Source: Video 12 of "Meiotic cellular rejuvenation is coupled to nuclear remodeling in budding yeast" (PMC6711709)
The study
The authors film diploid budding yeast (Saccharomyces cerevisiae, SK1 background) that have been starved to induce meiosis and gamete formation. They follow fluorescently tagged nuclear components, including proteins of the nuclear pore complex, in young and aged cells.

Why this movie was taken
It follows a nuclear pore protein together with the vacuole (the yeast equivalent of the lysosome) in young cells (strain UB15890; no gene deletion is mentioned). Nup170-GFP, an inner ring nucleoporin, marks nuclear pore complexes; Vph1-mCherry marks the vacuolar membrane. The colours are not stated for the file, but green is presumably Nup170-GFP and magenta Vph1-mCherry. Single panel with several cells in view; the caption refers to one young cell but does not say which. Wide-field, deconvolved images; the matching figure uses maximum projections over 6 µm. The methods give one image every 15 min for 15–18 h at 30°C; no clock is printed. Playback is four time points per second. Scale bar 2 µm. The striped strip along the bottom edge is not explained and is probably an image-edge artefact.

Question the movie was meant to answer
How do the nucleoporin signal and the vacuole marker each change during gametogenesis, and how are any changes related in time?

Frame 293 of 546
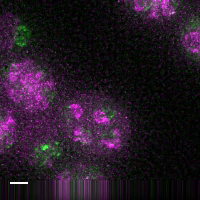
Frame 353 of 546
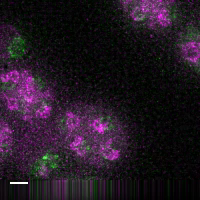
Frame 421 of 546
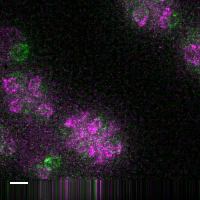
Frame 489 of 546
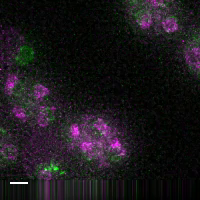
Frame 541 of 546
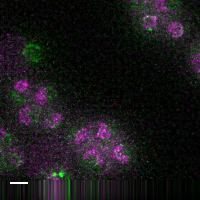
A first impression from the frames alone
A temporary, cell-by-cell phase of bright diffuse Vph1 follows vacuole rupture, then resolves back to four vacuoles. Seen: in the left tetrad, four separate vacuoles (278) become one bright, crowded Vph1 mass (293), then clear to four bodies (421-448). The top-edge tetrad looks crowded at about 293-340 and shows separate rings by about 386-402. The central tetrad crowds at about 402-448 and resolves by 489-525. The bottom-edge cell also shows a bright patch at about 217-247, but it is cut by the image edge. The episodes begin at different times, which argues against a field-wide focus or lamp change, and the two tetrads that lost clumps in the same step enter it hours apart. In the left tetrad the Vph1 haze is lower afterwards (448-541) than before (278). Inference: this could be a late maturation step, such as spore vacuoles temporarily fragmenting or spreading, ascus collapse changing spore depth, or clearance of mother-derived Vph1. Spores tipping out of the projected depth remains the simplest rival.

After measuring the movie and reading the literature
Yeast spore sacs shrink hours after clean-up
In five of the six whole yeast spore sacs measured, the sac later shrank around its four spores (in three of those five, largely within one 15-minute step) and its leftover fluorescence became brighter between the spores, from 45 minutes (an additional edge-cut cell) to 7 hours after the cell had cleared its discarded nuclear material.

What could not be tested comes first: there is no ascus or spore-wall marker, no raw stack and no bleach control, so the trigger, the origin of the haze and its removal remain inferred.

The bright Vph1 phase is present in 4 of 4 named cells, but is sudden in only 2 (left, bottom). In the left tetrad mean Vph1 rises 34% in one 15-min step after 13 flat points. The central tetrad changes over several steps. Neighbours start at different times, and a non-tetrad cell does not brighten with the left one, so the lamp is not responsible.

The gain lies mostly between the spores: in the left tetrad the centre doubles, 80 to 159, against 85 to 105 at the radius of the spore vacuoles, and corner rings are visible for most of the phase. The sac gets smaller as it brightens. The central footprint falls 37%; the left green edge moves in by about 4 px, although its red edge does not.

Other movies agree in 3 of 5. In video 1, Hsp104-eGFP turns in one step from uniform haze into a cross between dark spores, area -31%. Video 3 (Nsr1-GFP) loses 35%, and nuclei draw together. Video 4 shrinks in two steps. Video 13 shows no compaction in 5.25 h; video 5 was not measured. In total 5 of 6 whole cells shrink and brighten centrally, 4 of 7 episodes in one step.

My reading is that the ascus compacts and concentrates leftover fluorescence. Ascus collapse was one of the first reader's options; vacuole fragmentation and tipping are less likely. Several results do not fit neatly: summed signal ranges from -13% to +34%, nuclei do not move closer in video 1, and video 13 is negative.

The 'resolves back' half is weak. Only the left tetrad returns to four clear vacuoles, and only its drop at tp54-59 (-36% against -15% in the non-tetrad cell) exceeds bleaching or drift. The central decline does not, and green does not fall with red. Videos 1, 3 and 4 show no comparable fading.

Fig 7A already pictures the compacted central cell at +420 min without comment, and a review I opened states that vacuole rupture leads to 'compaction of the ascus'. The remaining possible novelty is the variable delay, 0.75 to 7 h in one field, based on few cells; the primary mega-autophagy papers and the Fig 7 source data were not read. The authors' raw stacks (idr0067) could settle it.

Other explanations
1. Tipping or moving of spores in depth: 0.07 as main cause. Against: four nuclei stay in view while area falls 31-35% in one step (videos 1, 3; 2 of 2 one-step cells with a nuclear marker). For: spores do rearrange at collapse in video 3. Untested in the main movie, since raw stacks were not available.
2. Spore vacuoles fragment and re-fuse: 0.08. For: at tp39-42 in the left tetrad rings are hard to see. Against: rings at the corners at tp40 and tp43-54, gain mainly central, and the same change with Hsp104 and Nsr1 tags. An added vacuole change is not excluded.
3. More Vph1 signal (synthesis, unquenching): 0.04. For: left disc sum +34%. Against: central sum falls.
4. Lamp, focus or display: 0.01. Onsets at tp28, tp39 and about tp51-54 in one field.
5. Fading by bleaching or drift rather than clearance: about 0.5. It can account for central (-27%) and most of left; not easily for left tp54-59.
6. Light stress or chamber conditions trigger compaction: cannot tell; no unimaged control.

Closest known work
PMC10890087 (review, J Fungi 2024), opened: spore maturation 'involves the rupture of the mother cell vacuole, leading to digestion of incompletely developed spores and compaction of the ascus'. Same: compaction follows vacuole rupture. Left over as possibly new: the delay (0.75-7 h after clump loss in video 12), its speed, and concentration of residual fluorescence between spores; the passage read gives none of these.
PMC6711709 (source), opened: lysis and clearance; compaction visible in Fig 7A, not described as far as found.
Eastwood 2012 and Eastwood & Meneghini 2015, cited by the source: not found by search, not opened; they may already give the timing.
PMC3213374 (from memory, a sporulation review): not in the open collection. PMC7529410: search result only.

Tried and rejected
Texture (CV) and top-14% brightness share did not mark the onset: left CV 0.32 to 0.28, central about flat. Left red edge: no inward shift. Video 13 footprint: no late change over 5.25 h after lysis, though the red channel did register lysis itself (5276 to 4763 px) and the same kind of measure found steps in videos 1, 3 and 4. Top-edge cell dropped as evidence of sudden onset. Clearance as a general phase withdrawn to 1 of 4 cells after comparison with bleaching and drift. Video 5 not counted. Ten searches at most; none found a primary paper on timing of ascus compaction.

